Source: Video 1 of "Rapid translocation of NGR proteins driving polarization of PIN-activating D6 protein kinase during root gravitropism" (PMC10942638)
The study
The authors examine how Arabidopsis thaliana roots sense gravity. Central root cap (columella) cells contain starch-rich plastids (statoliths) that sediment. The authors follow NGR1, a protein needed for root gravitropism, along with auxin-related reporters, after roots are reoriented.

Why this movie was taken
To follow NGR1 over an extended period after a root is placed off vertical. One greyscale panel shows a living root tip, imaged on a confocal microscope with a vertical stage. The signal is presumably NGR1-GFP from the native promoter (NGR1p::NGR1-GFP), probably in the ngr1/2/3 triple mutant; the caption says only NGR-GFP. The paper describes expression as highly specific to the columella. Statoliths have no separate marker or channel here. The root tip points left in the first frame; gravity is presumably towards the bottom of the image, but no arrow marks it. The printed clock runs from 00:00 to 04:40, without units, probably hours:minutes (about 5 min per distinct frame). No scale bar.

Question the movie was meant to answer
Where is the NGR1-GFP signal within the cells, and does its distribution change over time after the root is reoriented?

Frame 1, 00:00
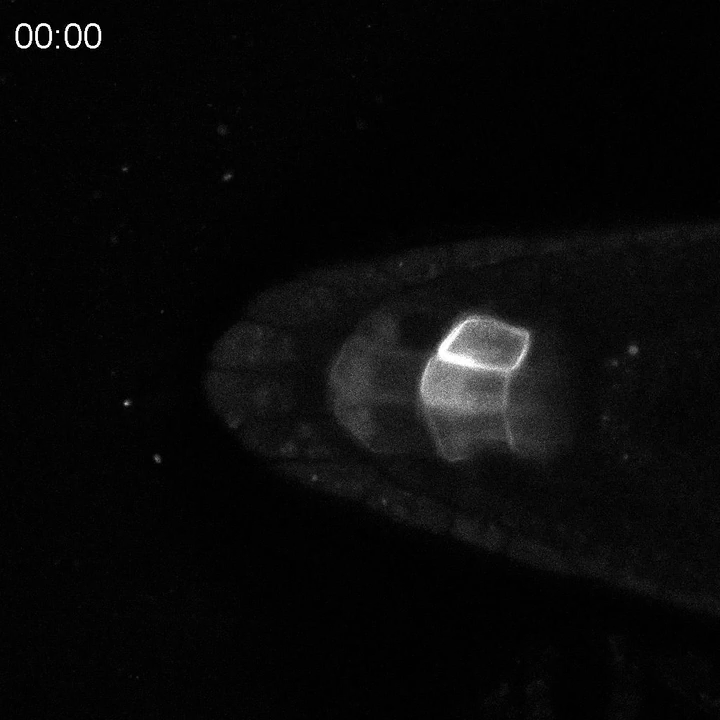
The root cap columella senses gravity here. In vertical roots, starch-filled statoliths rest on the tipward side of each columella cell; when the root is turned, they settle on the new lower side within minutes. Other work places NGR (LAZY-family) proteins between this sedimentation and auxin transport: they recruit RLD proteins, which influence PIN auxin exporters. More auxin then flows to the lower flank, slows elongation there and bends the root down. The experiment asks whether NGR1 itself changes position as the cells are reoriented.

At the start the root lies near horizontal, and NGR1 is concentrated in one tier of columella cells. The uppermost cell of the tier carries it around its whole periphery, as expected for a plasma membrane pool, but most strongly along the tipward face and the adjoining part of the lower face. That polarity could combine the old tipward side with the new lower one, so relocation may already be under way; the delay since turning is unknown. Its neighbours below are dimmer, with a diffuse interior signal, perhaps from lower expression or a different focal depth. Faint haze in older cap cells may be autofluorescence. Statoliths are unlabelled, so their position can only be inferred.

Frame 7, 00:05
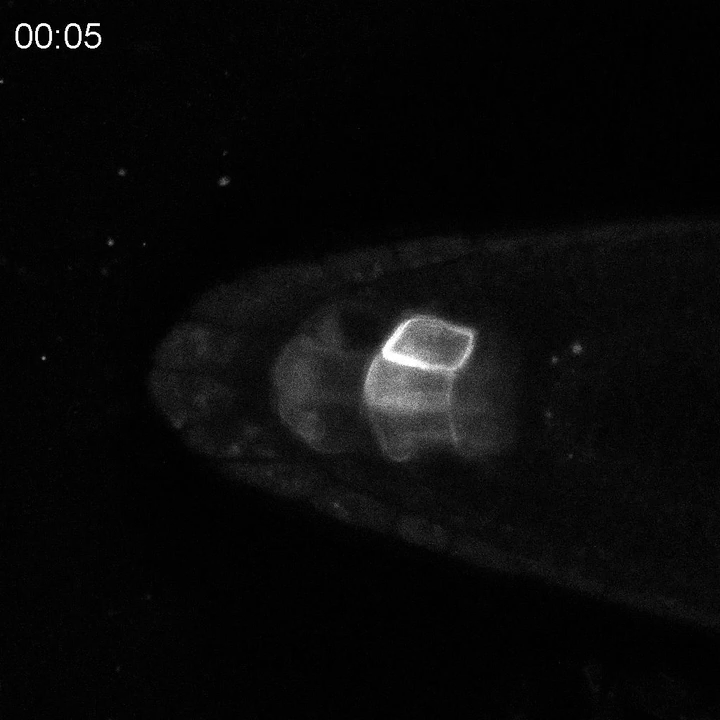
The root keeps elongating while NGR1 holds its asymmetric position in the columella. The cap, the columella and the bright specks within the root all advance tipward together by roughly the same distance, while particles outside barely move. Growth behind the imaged tip is therefore probably pushing it forward: cells in the elongation zone expand and carry the sensing cells along. The advance is more than half a columella cell length, a plausible five-minute step for an Arabidopsis root, which supports reading the clock as hours:minutes. The advance is nearly straight, with no clear downward bend yet.

In the uppermost columella cell, NGR1 still lines the whole periphery and is strongest at the tipward-lower corner and along the adjoining lower face. No clear redistribution occurs, so this polarity is not a momentary fluctuation. Either NGR1 had already responded to the turn before imaging began, or any further shift is slower than five minutes. The neighbouring cells keep their dimmer, diffuse signal.

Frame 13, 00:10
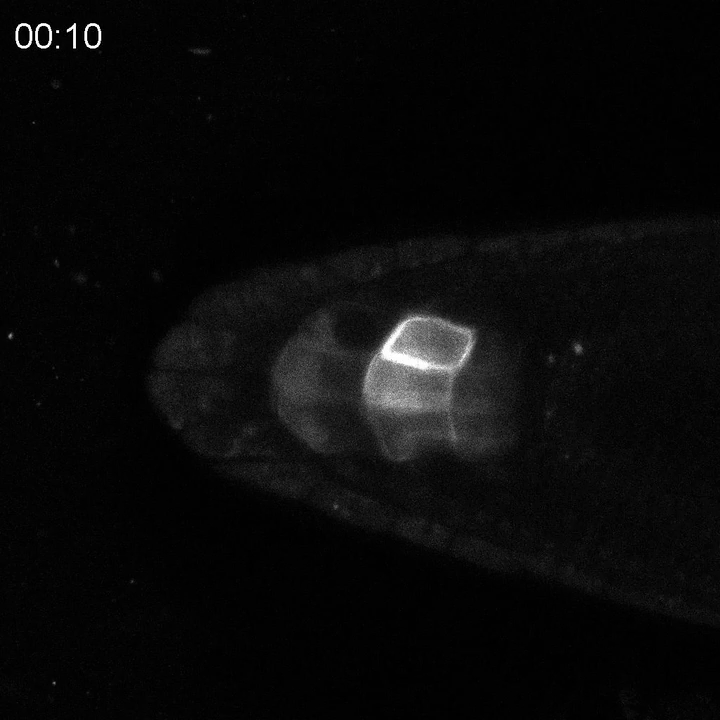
NGR1 stays polarised toward the tipward-lower side of the columella cells, with at most a slight strengthening along the lower face. In the uppermost cell, the tipward half of that face remains brightest, while the upper and rootward membranes keep a thinner outline. The lower face looks a little more sharply marked, but the difference is close to frame-to-frame variation, and its brightest part is at the display limit, where a further rise could not show. In the cell below, the diffuse signal again leans toward its lower side, hinting at the same polarity at lower intensity. If NGR1 follows the statoliths, its main response to turning was probably complete or well advanced before imaging began.

The root is still elongating, although the tip stays nearly in place: several particles outside shift rootward together by about the distance the tip advanced in the first five minutes. The stage is therefore probably following the tip now, and both intervals give a similar growth step. Any rotation of the tip is under 1°.

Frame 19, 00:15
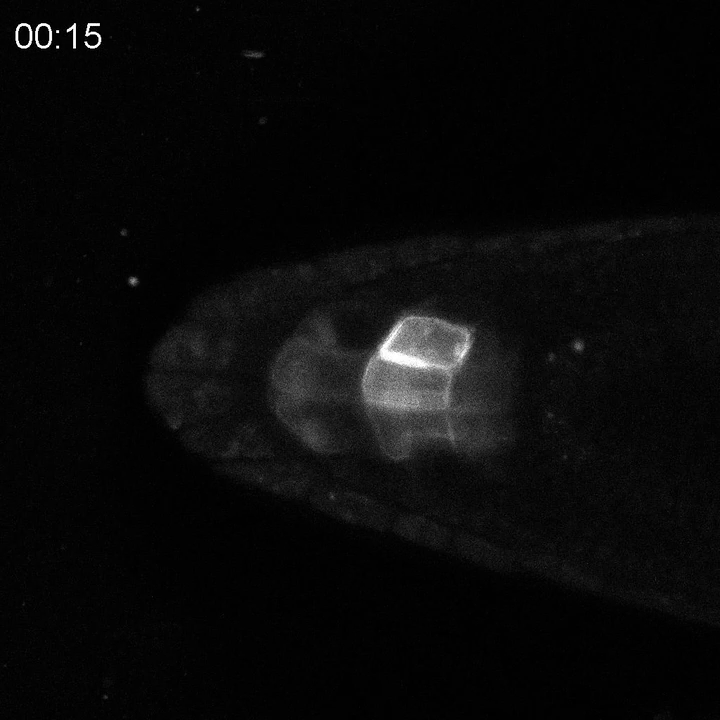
The uppermost columella cell keeps NGR1 strongest on the tipward half of its lower face, with thinner signal along the other membranes. The upper face is about a tenth dimmer than at the start while the lower face is unchanged; loss of NGR1 from the upper side or a small focus change could each do this. A small brighter patch now lies just inside the rootward-lower corner. It could be NGR1 on an internal structure, possibly a plastid, or membrane tilting into focus; one frame cannot decide. In the cell below, the lower side remains favoured, while the interior shows a darker zone toward its upper rootward part, perhaps a vacuole or another organelle excluding the protein.

The root is still elongating. Particles in the surroundings shift rootward together by about two-thirds of a columella cell length while the tip stays nearly in place, so the microscope is probably tracking it. If they are embedded in the medium, they give a growth step close to those of the earlier intervals. No downward bend is evident yet.

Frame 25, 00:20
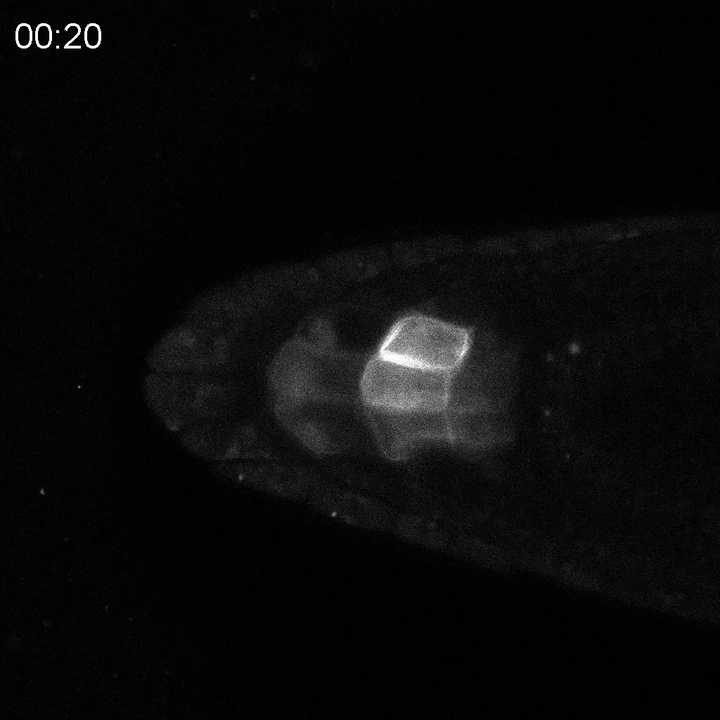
NGR1 is holding its lower-side domain in the columella while the signal on other faces begins to weaken. In the uppermost cell, the tipward half of the lower face is as bright as at the start, but the upper face is about 15% dimmer and the tipward face about 10% dimmer. NGR1 withdrawing toward the lower side could cause this, but so could a slow focus change, which would blur slanted faces first. Twenty minutes of a nearly constant lower band favours a maintained membrane domain, presumably balanced by continual delivery and removal, over a brief pulse. It does not show whether settled statoliths keep it there. The cell below still favours its lower side, and its darker upper rootward interior persists, consistent with a vacuole or organelle that excludes NGR1.

The patch inside the rootward-lower corner is no longer distinct, so it was a passing structure or focus change, not the start of a new NGR1 domain. The outside particles now form a pattern I cannot match, so this interval gives no growth estimate. The tip has turned by no more than about 1–2° since the start, too little to call a bend.

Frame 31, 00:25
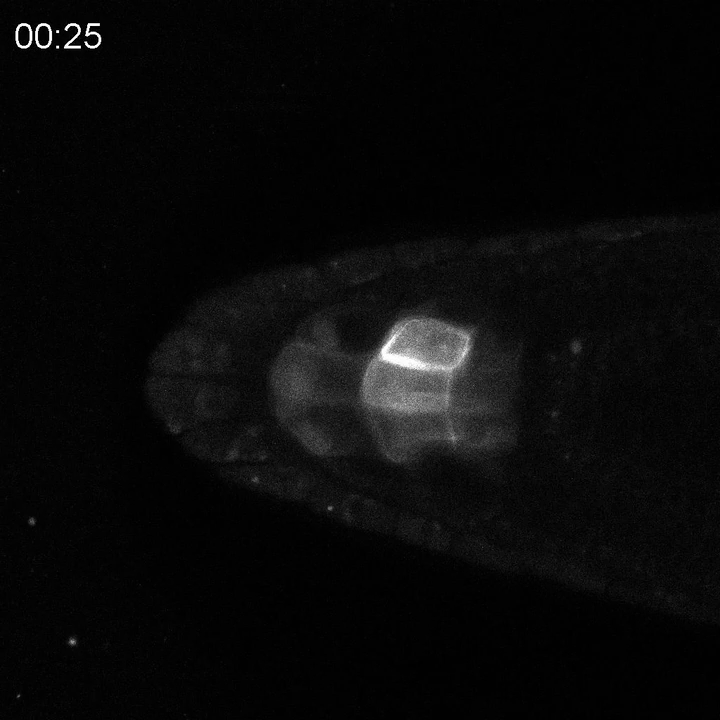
NGR1 keeps its lower domain in the columella, but the balance between faces is drifting. In the uppermost cell, the tipward half of the lower face is unchanged, while the upper and tipward faces have each lost about 15% of their signal since the start; the interior has not dimmed. A gathering of NGR1 on the lower side or a slow focus change remain equally possible. This cell and the one below press their membranes together at that face, too close to resolve here. The strong signal probably belongs mainly to the upper cell, because the lower neighbour's other membranes are much dimmer.

The cell below still shows more signal in its lower half, with a fairly sharp step to a darker zone above. Such a step suggests an organelle or vacuole edge shaping the cytoplasmic pool, so this cell is weaker evidence for membrane polarity than I implied earlier.

The root has probably begun to bend: both flanks and the columella have turned downward together by 1–2° since the start, gradually and in one direction. The change is small enough to miss in any one frame, and a slight settling of the mount could also give it.

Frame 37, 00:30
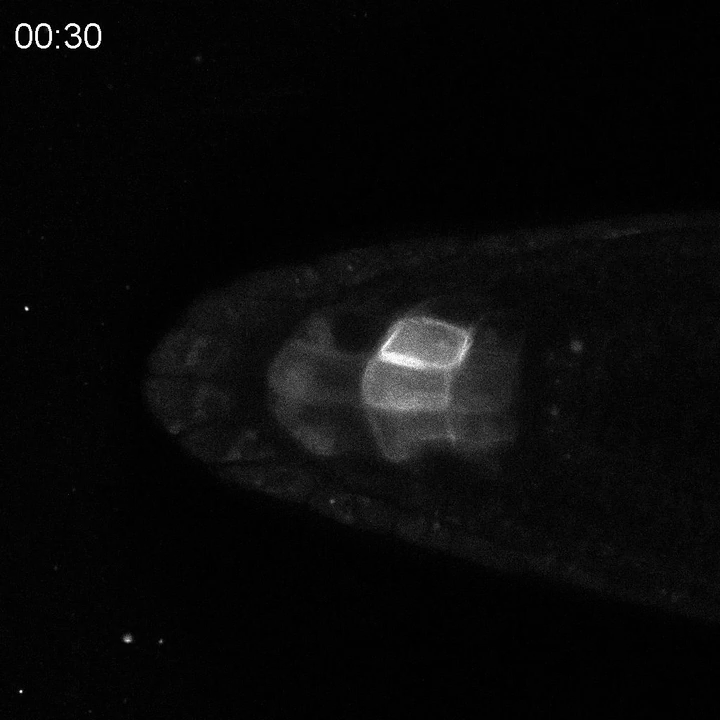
NGR1 remains concentrated on the lower side of the columella cells. In the uppermost cell, the tipward half of the lower face still carries the most NGR1, while the tipward face has lost about a fifth of its signal since the start. The lower band looks slightly broader and less sharp, and the rootward face shows a faint double line near its lower corner. A small focus shift across slanted membranes would explain these together better than NGR1 leaving its domain, since the peak has not moved to another face. The cell below keeps its brighter lower zone and dim rootward membrane, so NGR1 remains partly at its periphery and partly in its interior.

The root is turning slowly downward, by 1–2.5° in thirty imaged minutes. Such a start fits early gravitropism, in which growth begins to slow on the lower flank behind the view, though the time since turning is unknown and its true lag cannot be read. NGR1 was already polarised before this rotation was measurable. Auxin is not reported here, so the frames cannot show whether its asymmetry has developed.

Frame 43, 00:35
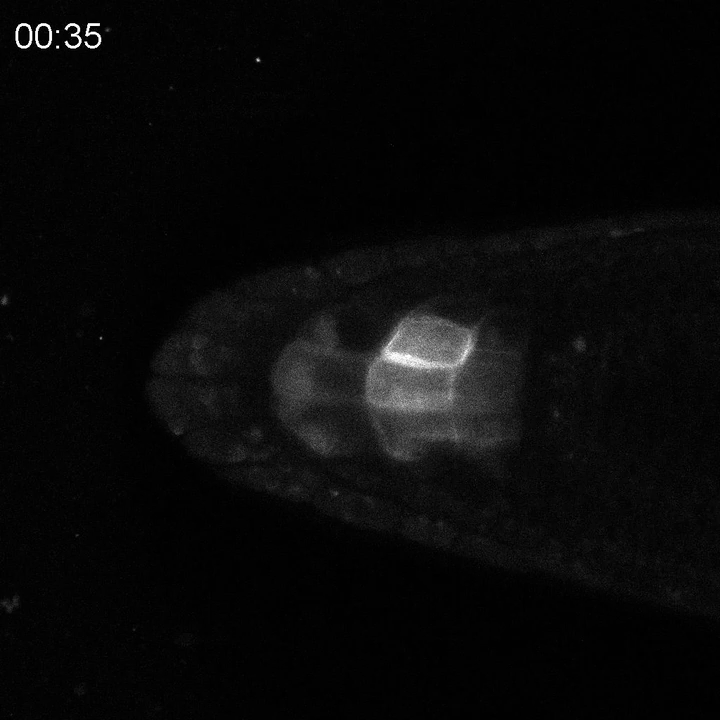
NGR1 keeps its main domain on the tipward half of the lower face of the uppermost columella cell, but its balance among the weaker membranes is changing. The upper and tipward faces have each faded by nearly a fifth in five minutes, while the lower and rootward faces hold steady, so the rootward face, especially near its lower corner, stands out more. Continued loss of NGR1 from the upper side as it gathers below could produce part of this. A focus change is more likely, since fading of the tipward face is not expected from lower-side gathering alone, the faint double line on the rootward face has also altered, and the main peak has not moved.

The cell below is little changed: its lower zone still holds more diffuse NGR1 than its upper zone, and its rootward membrane remains visible. The root continues its slow downward rotation, now 1.5–3° from the start, so the bend has begun while NGR1 still holds the lower-side pattern it had before.

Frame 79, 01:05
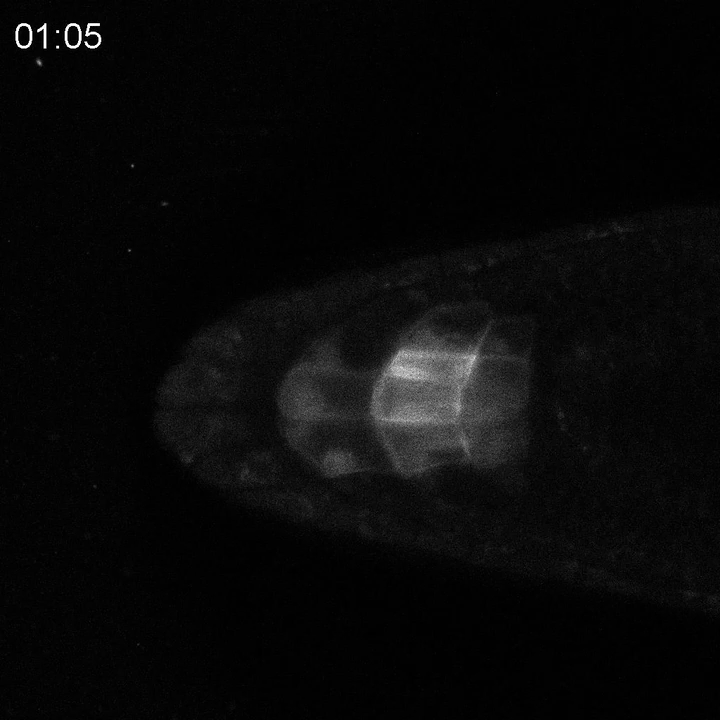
The root's gravitropic bend is gathering pace: flanks and columella have turned downward together by another 3–4° in thirty minutes, faster at the end than at the beginning. If elongation is slowing along the lower flank, this is the expected direction; drift of the mounted root could give a similar tilt, though a smooth acceleration makes it less likely.

The columella cells have also slid relative to the focal plane, so the loss of signal from the uppermost cell is not good evidence of relocation. Its walls fade in place while a different lateral wall appears within its former outline and moves upward, and a larger, dim cell comes into view above. Its strong lower band survives only as a short, blurred patch. The cell that held the brightest NGR1 is therefore probably leaving the plane, and its neighbour is replacing it, which makes focus the better explanation for the upper-face fading as well.

The cell below now shows a sharper NGR1 line along its lower face, with signal also on its tipward and rootward faces. Lower-side enrichment therefore probably extends beyond one cell, though the adjoining neighbour may contribute to that line and the focus shift may have sharpened it.

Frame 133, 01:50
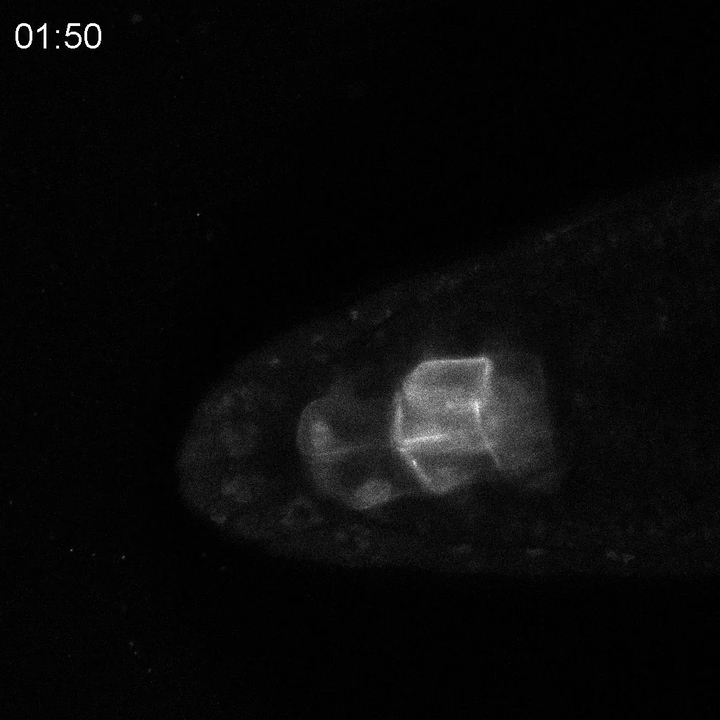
The root is now bending downward: its axis has rotated by roughly 10° since 01:05, with both flanks turning the same way over successive frames. This strengthens my tentative reading of gravitropism, probably driven by slower elongation along the lower flank behind the imaged tip. A drifting mount is now less likely, though not excluded.

NGR1 keeps a lower-side domain while the tip turns. In the middle columella cell of the bright tier, the tipward half of the lower face carries about half as much signal again as the rootward half, and adjoins a bright tipward face. Above it, a cell with a closed outline and a sharp upper membrane has come into focus. It is probably not the cell that was brightest at the start: that one faded in place as this cell's upper wall appeared within its outline. The two cannot be compared as one cell changing its polarity. The new cell's upper, rootward and lower boundaries are about equally bright and the lower one is blurred, so it shows no clear polarity yet.

Older columella cells show clearer internal patches near their tipward or lower sides. These could be NGR1 associated with settled statoliths, but nuclei or autofluorescence are equally possible without a plastid marker.

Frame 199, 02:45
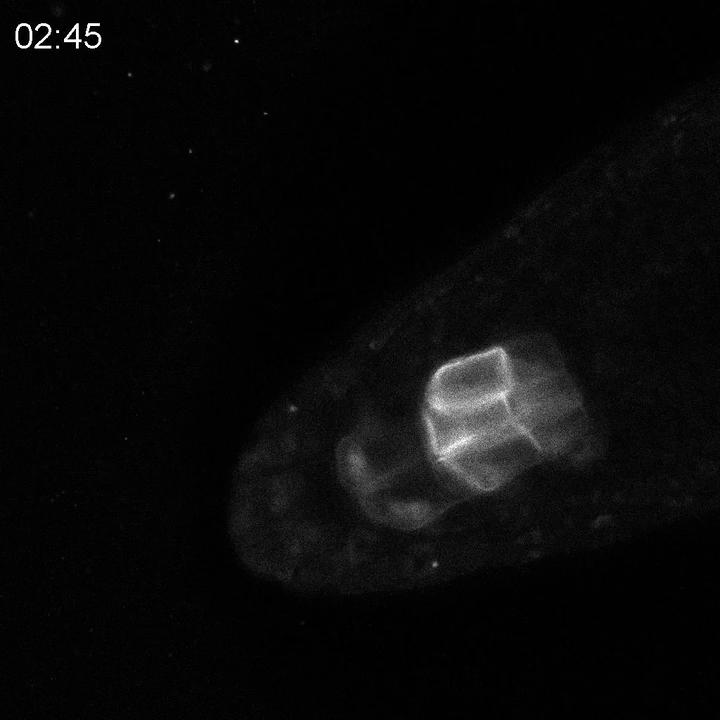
The root keeps bending downward, with its axis and columella turning together by about 15° since 01:50, close to the earlier pace. The axis now points roughly 25° below horizontal. Such sustained, one-way rotation fits gravitropism better than a drifting mount, probably through slower elongation on the lower flank behind the view.

NGR1 turns with the cells and keeps its domain: in the middle cell of the bright tier, it remains strongest on the tipward half of the lower face. The upper cell's lower boundary is readable again and brightest toward its tipward end, but its upper membrane is also strong, so its polarity is modest. I see no clear return toward a purely tipward pattern. The root is still far from vertical, so the lower faces should remain gravitationally low and statoliths could still rest there.

Older columella cells keep their patches near tipward or lower sides, consistent with statoliths but also with structures simply carried along.

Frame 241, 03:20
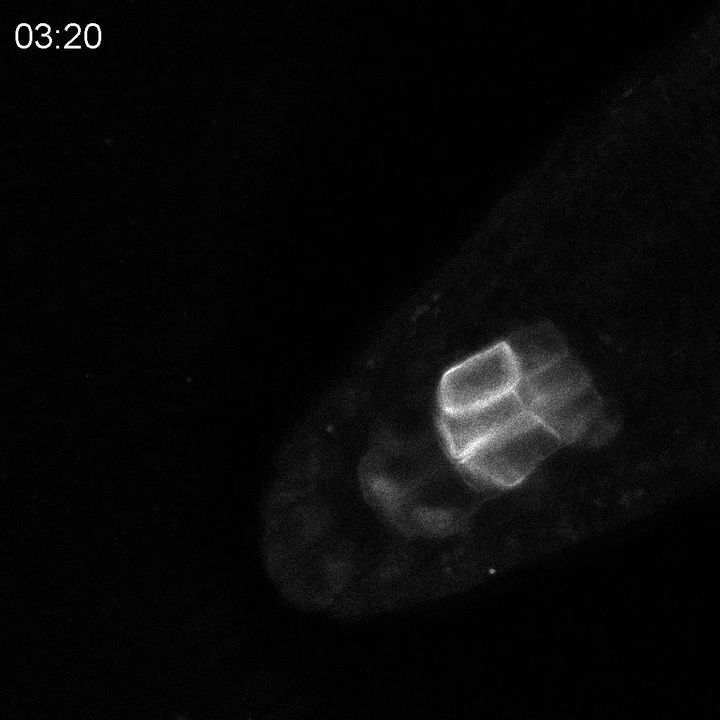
The root continues to bend down: its flanks and columella have rotated together by another 8° in 35 minutes, a similar or slightly slower pace, leaving the axis just over 30° below horizontal. Gravity sensing therefore probably still drives unequal elongation behind the imaged tip.

NGR1 remains strongest around the tipward-lower corner of the middle cell and along its lower face. There it forms a narrow double line, probably the closely apposed membranes of this cell and the one below, so some of that signal may belong to the neighbour. The upper cell is becoming more asymmetric: its lower boundary has brightened by about 15% while its upper membrane has held steady, so the lower side now exceeds the upper by about a fifth. NGR1 gathering on the lower side could cause this, but that boundary is also shared with the middle cell and has come into sharper focus. As the root turns, tipward faces become more gravitationally low, but I see no clear transfer of NGR1 onto them.

The younger rootward tier shows clearer cell boundaries, while patches in older cells are somewhat dimmer. Columella maturation, with expression rising in young cells and falling in old ones, could contribute, but a focus change is at least as likely.

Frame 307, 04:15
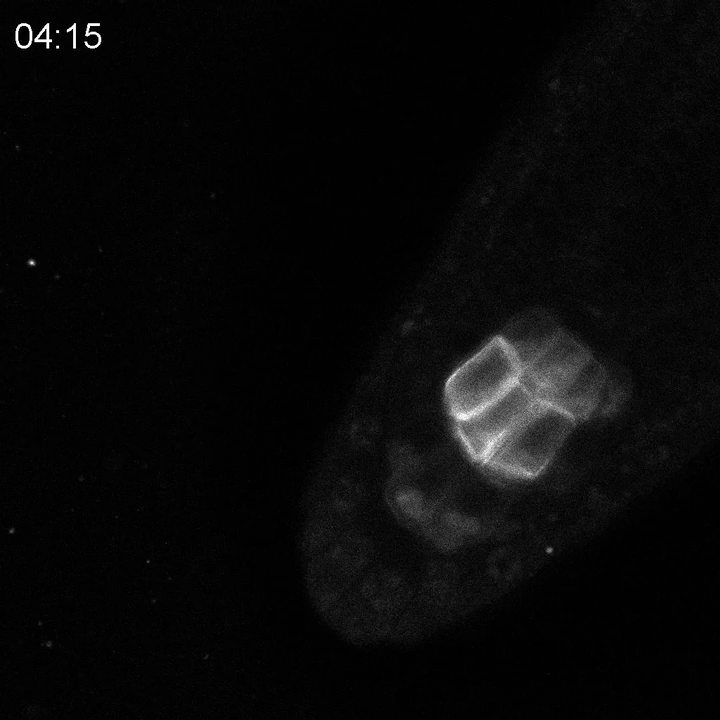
The root is still bending toward gravity. Its flanks and columella have rotated together by about another 12° in 55 minutes, a rate close to that of the last interval, leaving the axis roughly 45° below horizontal. The lower flank behind the view is therefore probably still elongating more slowly than the upper.

At this angle the tipward and lower faces of each columella cell are about equally low, so statoliths should collect in the corner between them. NGR1 fits that: the middle cell carries it strongly along both its tipward face and the tipward half of its lower face. This placement was already present when the axis lay only about 10° below horizontal, though, so it shows a retained domain rather than fresh tracking of gravity. The upper cell's outer membrane has dimmed by nearly a fifth, about twice as much as its lower boundary, while the middle cell's lower line has hardly changed. Even bleaching would not produce that difference, so either NGR1 is leaving the upper side or that membrane is drifting out of focus.

The lower cell's outline is clearer around a darker interior, perhaps its vacuole. The brighter patch in an older cell is now compact and rounded, which makes a nucleus at least as plausible as statoliths.

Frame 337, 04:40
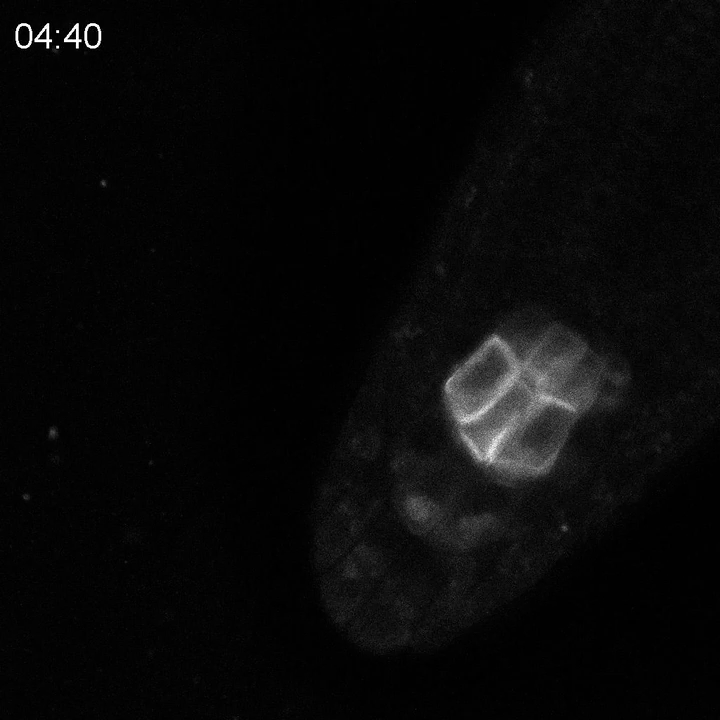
The root is still bending toward gravity, but more slowly: its flanks and columella have rotated together by about 4–5° in 25 minutes, leaving the axis near 50° below horizontal. The tip also advances past the surrounding particles about a quarter more slowly than in the first hour or so. Unequal elongation behind the view probably continues, weaker as the root nears vertical or as growth slows overall.

NGR1 remains strongest at the tipward-lower corner of the middle columella cell and the adjoining lower face. That face has sharpened from a double line to nearly a single one, probably because the apposed membranes now lie more edge-on. The tipward faces have become slightly lower than these lateral faces, yet NGR1 shows no clear transfer between them.

The upper cell is now clearly asymmetric: its outer upper membrane has dimmed by almost another fifth, while its lower boundary has lost only about 5%, leaving the lower side about 1.6 times as bright. Continued loss of NGR1 from the upper side would do this. A focus shift could too, since its tipward face has also dimmed. The lower cell's outer lower face, which adjoins no bright neighbour, is weaker than its shared boundary, so paired membranes may exaggerate lower-side polarity. Overall, NGR1 keeps an uneven membrane domain throughout the bend; whether statoliths maintain it remains unresolved.

